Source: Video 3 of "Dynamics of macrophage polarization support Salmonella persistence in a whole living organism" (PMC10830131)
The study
The authors inject Salmonella Typhimurium into the hindbrain ventricle, a closed brain compartment, of zebrafish embryos 2 days after fertilisation. They follow bacteria and innate immune cells in the living, anaesthetised animals over hours to days.

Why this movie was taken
It is part of the description of how neutrophils and bacteria interact early after infection. Embryos are Tg(mpx:GFP), so neutrophils are green. The injected Salmonella carry a DsRed plasmid and are red. The grey background appears to be a transmitted-light image of the tissue. Two larvae are shown side by side: left, injected with PBS (control); right, injected with Salmonella. Each frame is a maximum projection of a confocal stack, so overlap of colours does not by itself prove that one object is inside another. Stacks were taken every 3 min for about 13 h; the printed clock (hours:minutes post-injection, hpi) runs from 02:00 to 14:57. Scale bar 30 µm.

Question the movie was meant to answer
Where are neutrophils in infected and control larvae, how do their number and position change over time, and how do they relate to the bacteria?

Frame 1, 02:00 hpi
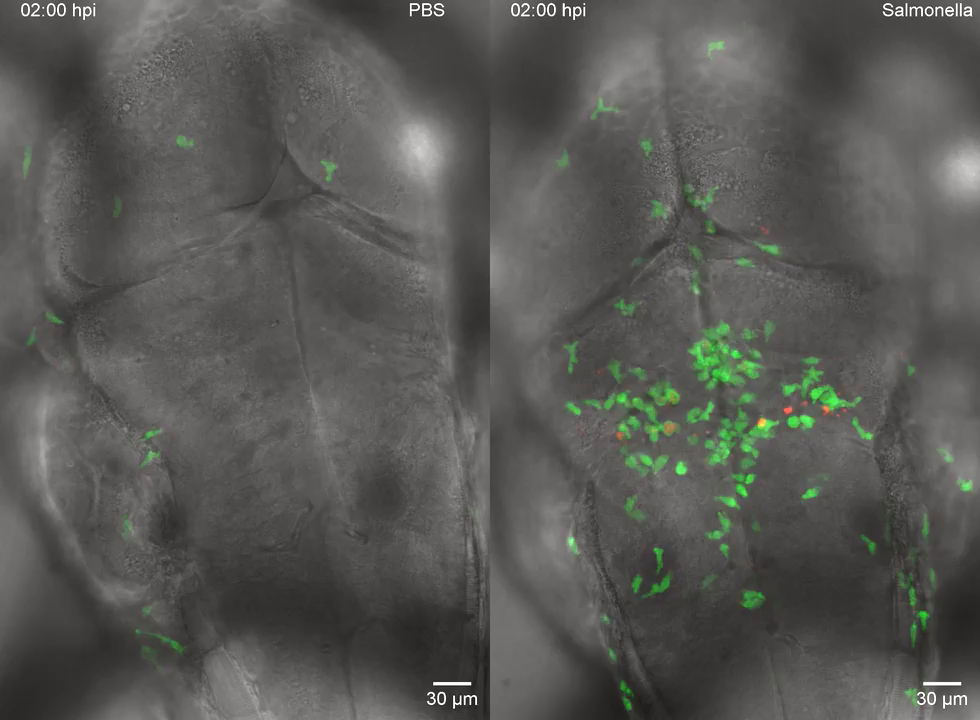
The hindbrain ventricle is a fluid-filled brain cavity that at this age normally holds few or no neutrophils; those cells patrol the head tissues or wait in blood and haematopoietic tissue. Salmonella placed there must be detected by resident cells, probably macrophages and the ventricle lining, whose chemokines and other attractants call neutrophils in. In other infections, neutrophils then engulf bacteria and attack them with granule enzymes, including the myeloperoxidase whose promoter drives this GFP, and with reactive oxygen. The PBS larva tests how much of the response comes from injection alone.

By 2 hpi the infected larva has already mobilised its neutrophils. Roughly a hundred occupy the hindbrain, packed into a midline cluster with groups on either side, while the control has only scattered cells around the head margins and almost none over the hindbrain. Injury and fluid therefore do not explain the gathering, at least in this pair. Elongated neutrophils along the infected head's flanks may be further recruits. DsRed bacteria lie in small patches among the neutrophils, and several rounded GFP cells coincide with DsRed signal. That fits early phagocytosis, though in a projection a bacterium above or below a cell would look the same.

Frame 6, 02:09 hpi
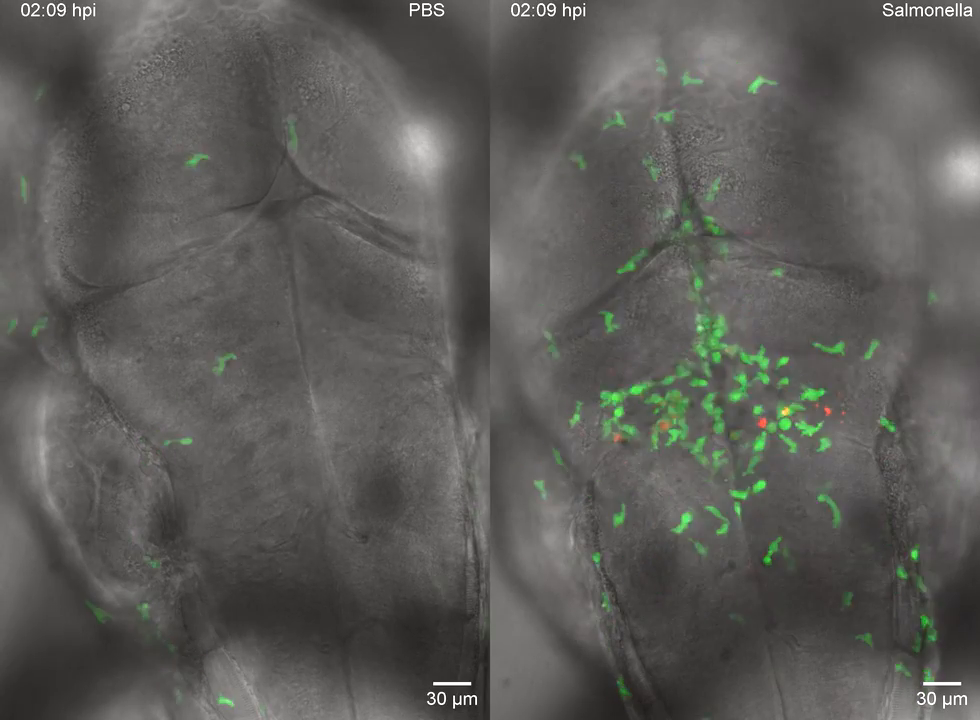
The infected larva's neutrophils are searching rather than holding still. In nine minutes the packed midline cluster has loosened and narrowed, and cells have spread into a band across the hindbrain, level with the bacteria. Their elongated, bent shapes fit fast amoeboid crawling, probably driven by actin at the front and steered by local attractants, including signals neutrophils release to one another. Numbers look similar, so this is mainly redistribution.

The larger DsRed clumps hardly move while neutrophils pass around them. Of two neighbouring clumps on one side of the midline, one has lost its GFP overlap and the other has gained it. That weakens my earlier phagocytosis reading for these: they look more like brief contacts or crossings at different depths, perhaps with bacteria held on tissue or inside unlabelled macrophages. The rounded double-positive cells on the opposite side persist and remain better candidates for uptake.

In the control, a couple of neutrophils now lie over the hindbrain without gathering, consistent with patrol.

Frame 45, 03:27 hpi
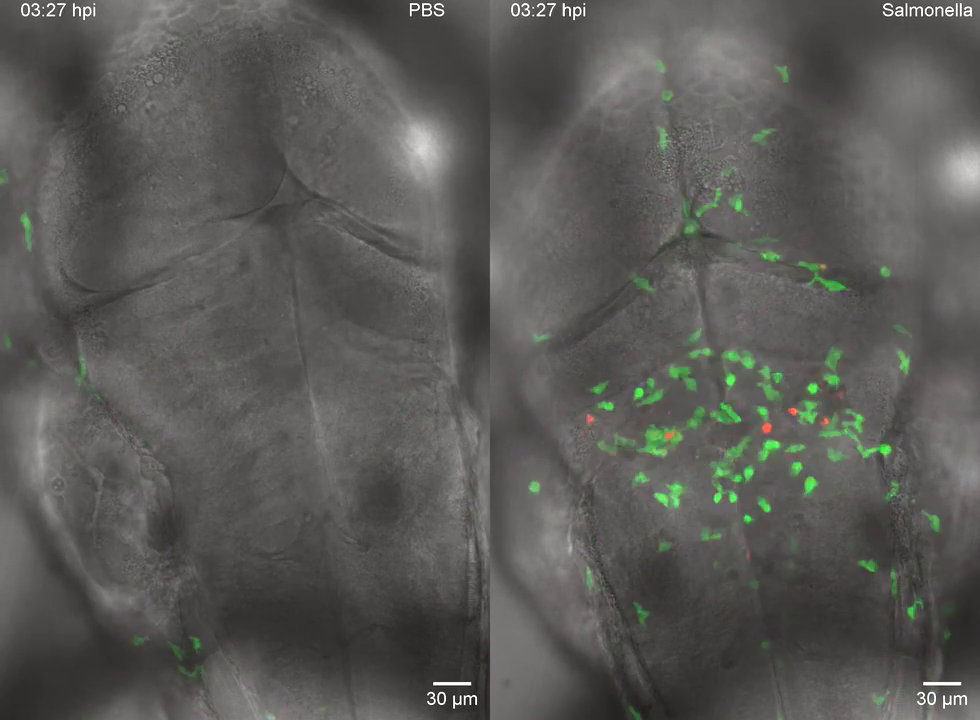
The infected larva's neutrophils have shifted from mass gathering to dispersed patrol with local, short-lived clustering. The midline stream thins and breaks up, apart from a brief file of cells toward the midbrain-hindbrain boundary around 02:36, and the band opens into separate cells spread across the hindbrain. Numbers there hold or fall slightly, so recruitment has probably stopped outpacing departure; cells moving out of the imaged depth could also contribute.

Attraction persists at one bacterial patch to one side of the midline. Neutrophils pack around it near 03:00, then partly disperse, resembling a small swarm, and the DsRed-GFP overlap there remains compatible with uptake.

Across the midline, one compact DsRed clump moves less than 10 µm, yet neutrophils visit it repeatedly: it overlaps GFP at 02:18, 02:33-02:45 and 03:03-03:06, and is free of GFP between. Its neighbour wanders only a few micrometres and has similar brief overlaps, the last near 02:54. Repeated contact without displacement or lasting overlap suggests that neutrophils probe bacteria already held by something else, perhaps an unlabelled macrophage. On the swarm side of the midline, a further, more lateral clump drifts outward about 30 µm as one piece after 03:06, mostly without GFP, which also fits a macrophage carrier, though aggregates moved by other cells remain possible.

The control's few hindbrain visitors have gone, supporting patrol.

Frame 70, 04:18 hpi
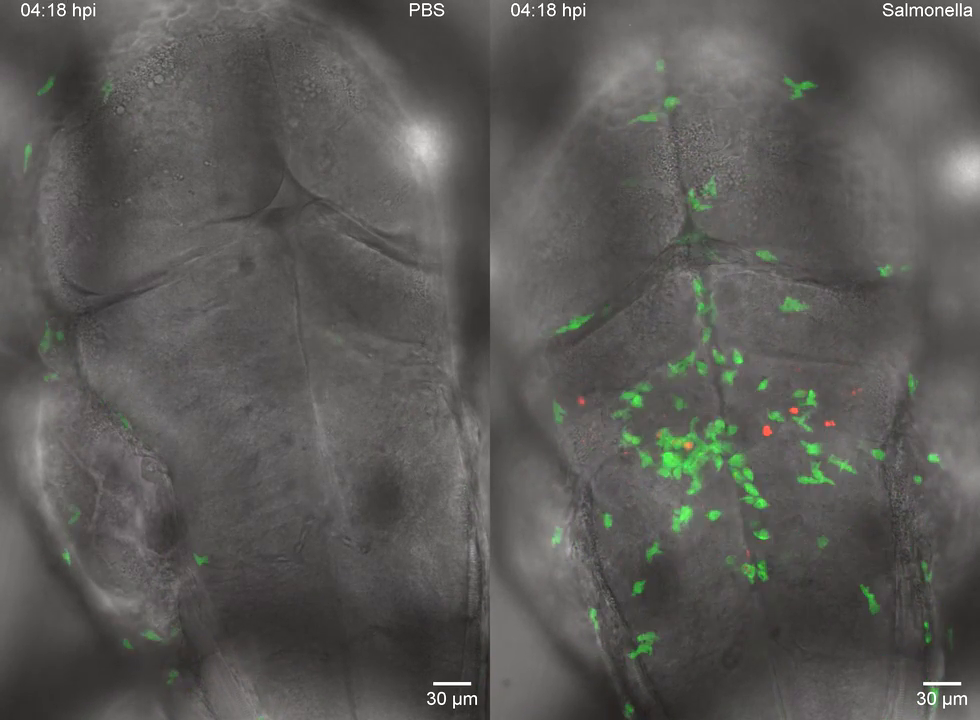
The infected larva's neutrophils switch from dispersed search to coordinated swarming. Until 04:09 they keep spreading, many reaching further back in the hindbrain. Then, within about nine minutes, dozens converge on the bacterial patch beside the midline, while files of cells lie along the midline ahead of and behind the cluster. Total numbers look similar and the opposite side thins, so this is mainly redistribution.

Such abrupt convergence suggests a relayed signal. In other zebrafish swarms, pioneer neutrophils release ATP and leukotriene B4, which draws in neighbours; a dying cell or newly exposed bacteria could be the trigger here, though neither is visible. The GFP-DsRed object in the swarm has shifted roughly 10-15 µm toward the midline, compatible with a neutrophil carrying bacteria.

The clumps across the midline attract no swarm. One overlaps GFP at 04:09 but not at 04:18, again fitting transient contact, so bacterial presence alone does not set the target. The control's neutrophils stay at the head margins.

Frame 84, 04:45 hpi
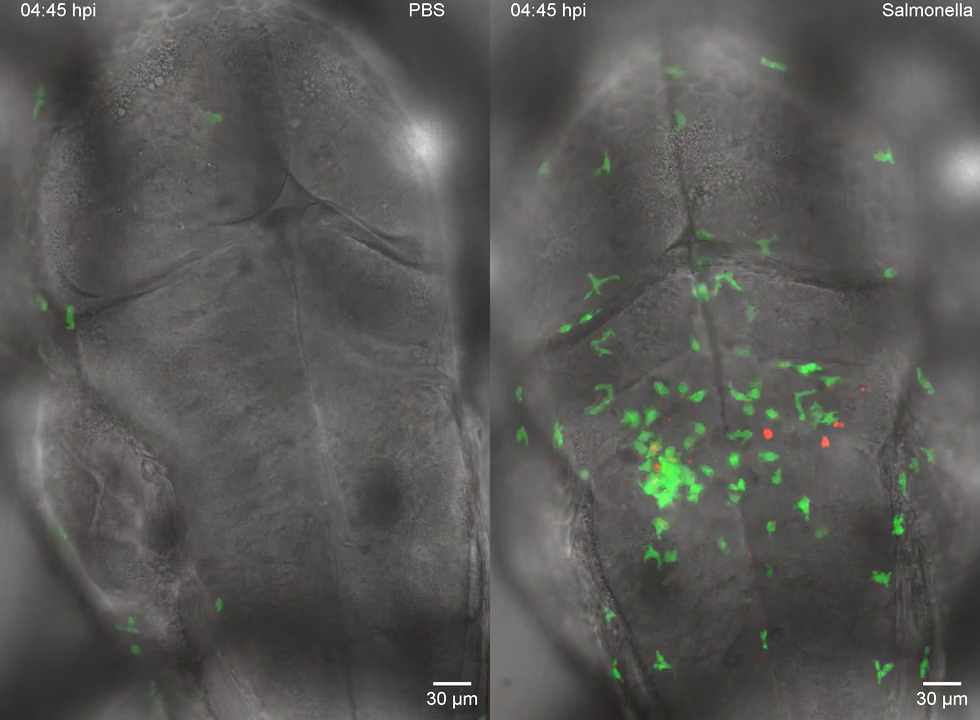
The infected larva's neutrophils let one swarm collapse and then build a tighter one beside the same midline-adjacent bacterial site. By 04:36 the cluster has loosened into small groups and arcs across the hindbrain. Cells then converge until, at 04:45, a dense knot sits just behind the DsRed patch. Swarming is therefore pulsed, probably because relayed attractants such as LTB4 fade, or receptors desensitise, until a new trigger restarts the signal.

A candidate trigger is visible: a DsRed clump initially without GFP travels inward about 80 µm, roughly 3 µm/min, and nears the patch as the new swarm forms. Directed transport suggests an unlabelled host cell, probably a macrophage, although timing alone cannot show that it caused the convergence.

Across the midline, one clump stays put while its neighbour moves about 35 µm outward to join a third. That third clump overlaps GFP from 04:21 to 04:30, then loses it, so lasting uptake by a neutrophil looks unlikely there. The control still shows no gathering.

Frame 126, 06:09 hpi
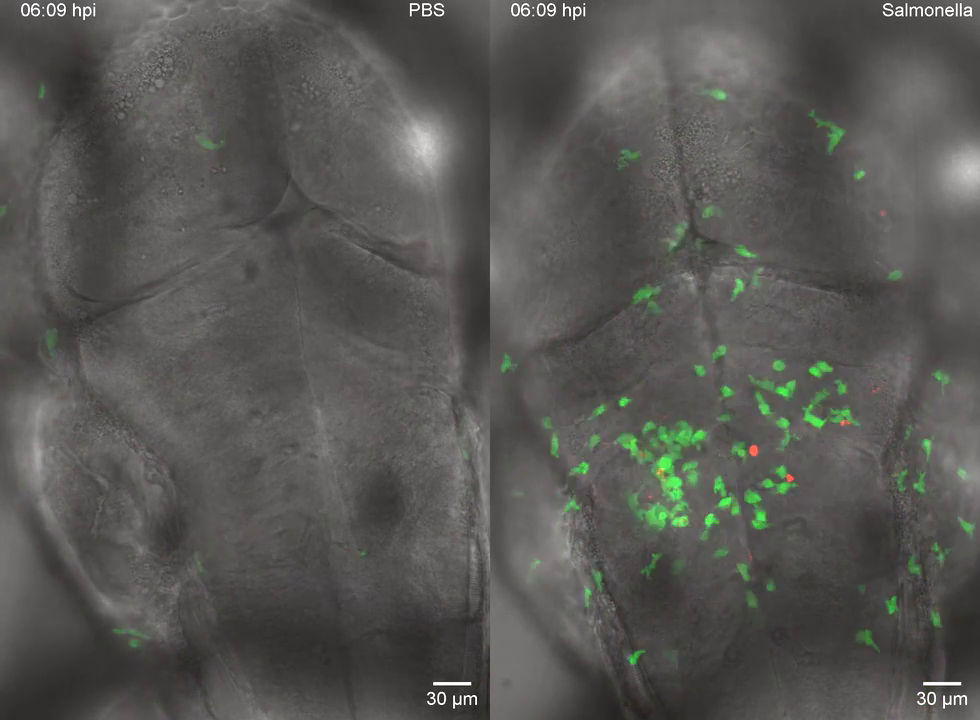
The infected larva's neutrophils build their largest swarm at the midline-adjacent bacterial site, then keep re-forming it in pulses while splitting their effort. The 04:45 knot does not collapse at once: it more than doubles in area by about 05:00, when nearly two thirds of the hindbrain's GFP lies on that side of the midline. GFP-covered area over the whole hindbrain also rises by about a fifth by 05:15, so new arrivals probably join, although unpacking of overlapping cells would add to this. The cluster then opens around several small DsRed spots, tightens somewhat near 05:27, spreads out by 05:54 and re-gathers by 06:00-06:09 as a group of mostly rounded cells. Repeated return suggests a lasting local stimulus, perhaps surviving bacteria or dying cells, with relay and receptor desensitisation setting the pulses.

Across the midline, neutrophils form a smaller cluster between DsRed clumps near 05:42, and some remain at 06:09, so competing attractant sources could divide the pool.

One clump there travels about 30 µm backward by 05:00, then slows. Its GFP overlap at 05:12 is gone by 05:27, so an unlabelled carrier still fits better than neutrophil uptake. The large clump, fixed since 02:00, begins to wander after about 05:15, drifting some 15-20 µm while keeping its size and brightness. That is easier to explain with a motile host cell than with bacteria stuck to tissue. In the control, only isolated neutrophils cross the hindbrain.

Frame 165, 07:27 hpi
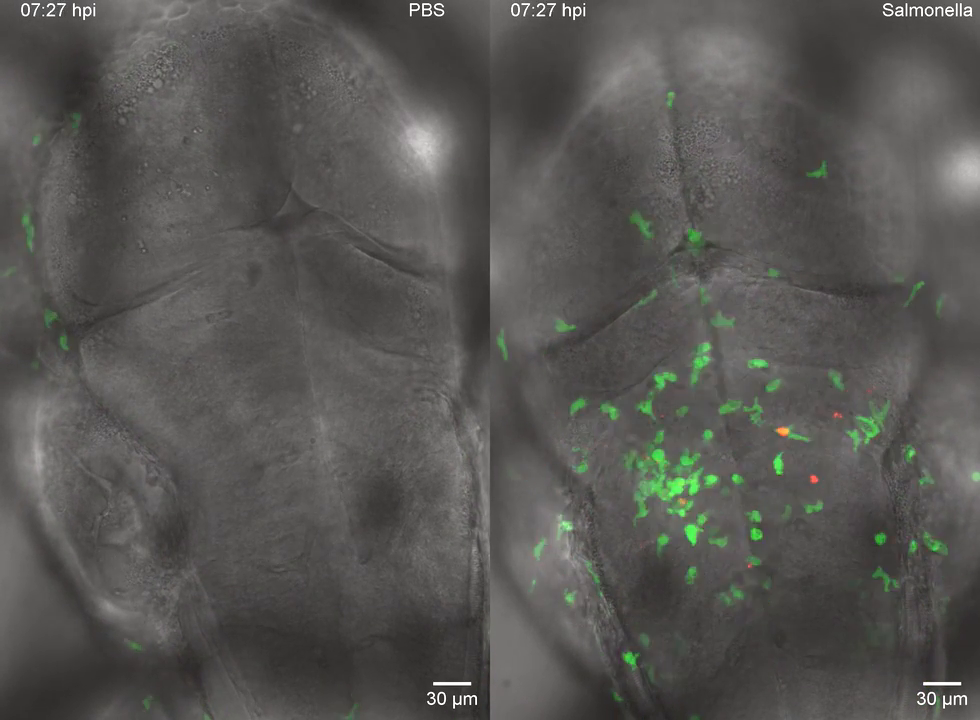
The infected larva's neutrophils still return to the midline-adjacent bacterial site in a swarm as dense as the one just after 06:00. The cluster loosens until about 07:00, regathers sharply by 07:09 to nearly its earlier area, and remains grouped but less tight at 07:27. The earlier swarms peaked near 05:00 and 06:03, so the pulses come roughly an hour apart. GFP-covered area over the hindbrain falls by about 15% after 06:30, so the swarm is maintained while the surrounding pool thins, through departure, death or cells leaving the imaged depth. Persistent DsRed spots suggest the local stimulus has not been cleared.

Across the midline, neutrophils assemble a ring-like group around 06:24 that breaks up by about 06:36. It contains no obvious DsRed, so host-derived signals may be enough to hold a brief cluster.

The large DsRed clump there wanders and changes outline, and moves about 35 µm outward and forward after 07:00, while a more lateral clump stays put. This favours a motile host cell, probably a macrophage, over a tissue-bound aggregate. It overlaps GFP briefly at 07:03 and 07:21 and again at 07:27, beside an elongated neutrophil, with GFP-free frames between the first two. That pattern looks like repeated contact or depth crossing more than transfer of bacteria. The control's hindbrain stays almost empty.

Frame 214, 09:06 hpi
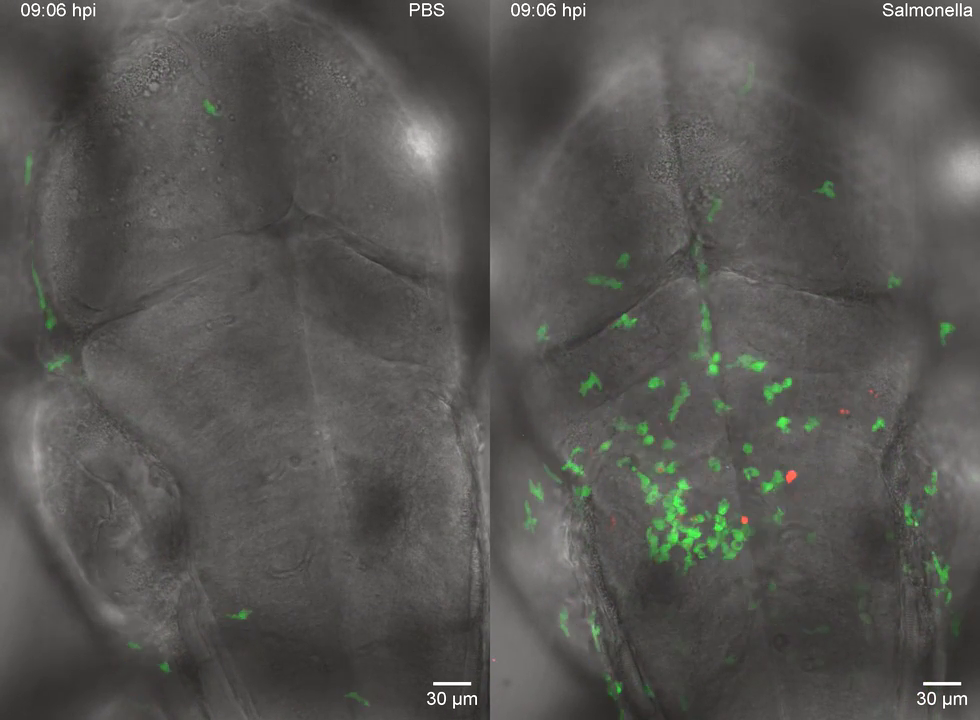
The infected larva's neutrophils swarm again, and the whole swarm travels with its bacteria. The cluster stretches out by 07:42, closes into a dense knot over a DsRed spot by 08:00 and is a compact ball of rounded cells at 08:15. Between 07:24 and 08:00 the cluster and this spot both shift about 30 µm toward the midline. The attractant source therefore probably moves with the bacteria, either because a neutrophil in the swarm carries them or because an unlabelled carrier is being followed. DsRed there becomes faint after 08:00; bacterial killing, masking by dense GFP or a depth change could each explain that. The ball then opens, and by 09:06 dozens of cells form a broad crescent centred about 20 µm further back. Density stays high although GFP-covered area over the hindbrain falls further, so a smaller pool still commits to one focus; packing in the ball exaggerates the drop.

Across the midline, the large clump loses its GFP overlap by 07:30, regains it briefly near 07:50 and loses it again, so lasting transfer to a neutrophil is unlikely. It moves forward about 40 µm, reverses several times, and travels back and inward about 60 µm in the last 18 minutes. Its smaller neighbour, which had only wandered, travels inward from about 08:15 to the swarm's edge, with brief GFP overlaps on the way. Both remain compact, which supports carriage by unlabelled macrophages that neutrophils touch, possibly drawn by the same signals. The control still shows only isolated patrolling cells.

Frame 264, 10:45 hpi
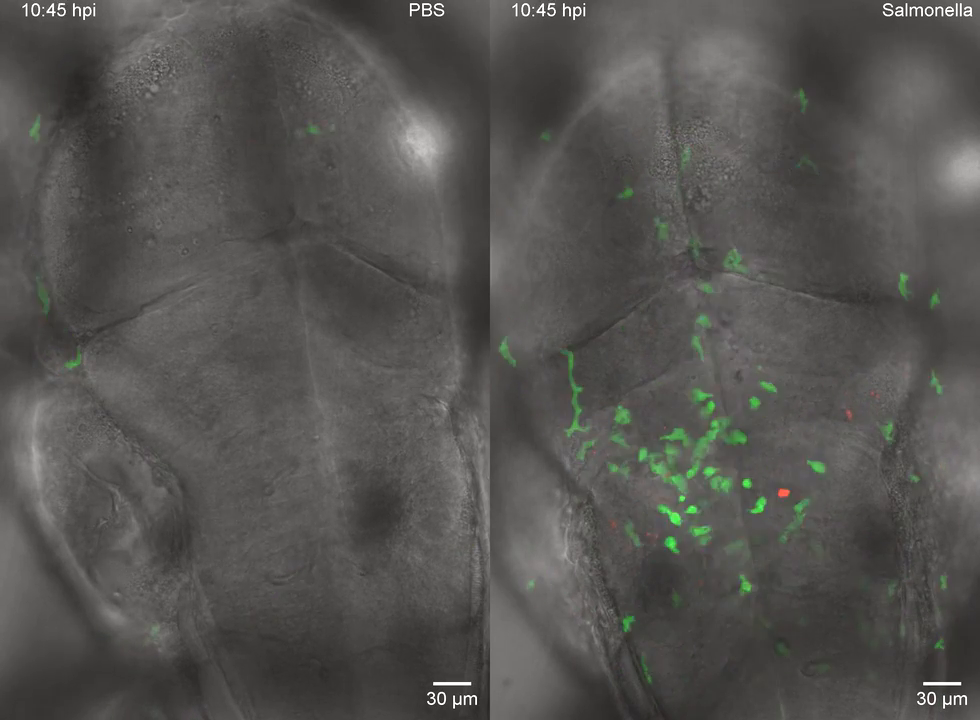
The infected larva's neutrophils dissolve their large swarm and, by 10:45, have not rebuilt one of that size. The crescent splits by 09:21 into groups around DsRed spots. These shrink to two small clusters by 09:54, open by 10:12, re-form weakly at 10:30 and loosen again. GFP-covered area over the hindbrain recovers as the packed swarm opens, then falls by about a quarter between 09:30 and 10:36, to less than half of its 02:00 value, while single cells stay as bright. The pool available for relay has therefore probably thinned through departure, death or movement out of the imaged depth. Death is plausible: in zebrafish larvae with a localised Salmonella infection, neutrophils die by an Nlrp3-dependent route within hours (PMC12830592), but nothing here reports it.

The small DsRed carrier crosses the midline into the dispersing swarm, about 35 µm by 09:39, overlapping GFP from time to time. It then loses its compact form: small spots remain near 09:54, and only faint ones by 10:45. A dying carrier, bacterial killing, transfer to neutrophils or a depth change could each explain this.

The large clump overlaps GFP briefly at 09:18 and 09:30. Around 10:12 neutrophils line up beside it and partly overlap it, but they leave by 10:30 while it stays bright and compact, so these contacts neither cleared nor dispersed it. The control still shows no gathering.

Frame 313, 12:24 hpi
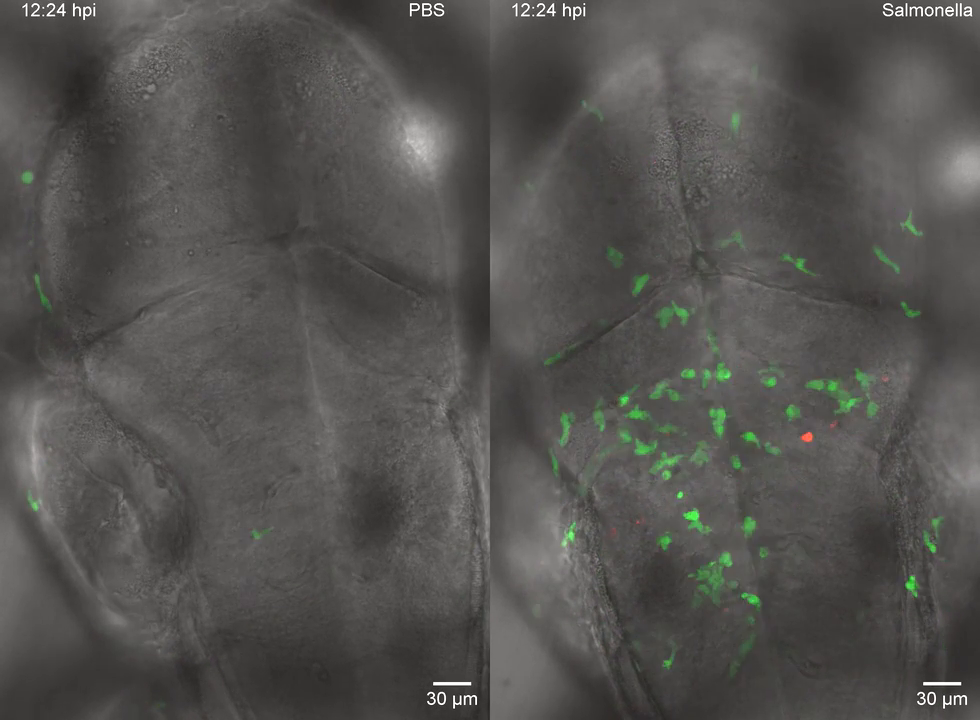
The infected larva's neutrophils give up the single dominant swarm and search the whole hindbrain, pausing in small, short-lived groups. The remaining cluster opens by 11:18. A small group gathers near the front midline between 11:36 and 11:45, without obvious DsRed, and loosens by 11:51. By 12:24 neutrophils form a loose band across the front hindbrain, with modest groups near lateral DsRed spots and at the rear midline. Several weak attractant sources, none strong enough to sustain relay, could explain this.

GFP-cell numbers hold through this interval, but at less than half of the 02:00 level. The pool is therefore no longer shrinking, yet it is already small, so too few neighbours to relay a signal remains a fair explanation for weak swarming, alongside the loss of most DsRed spots that could act as targets. Cells along the midline across the midbrain-hindbrain boundary suggest continued traffic.

The large DsRed clump moves forward and outward about 50 µm by 12:06, then slightly back, staying bright and compact. Neutrophils approach without lasting overlap or engulfment, so a motile macrophage sheltering bacteria remains plausible. Faint DsRed spots persist elsewhere, so clearance is incomplete. The control hindbrain holds only an occasional lone neutrophil.

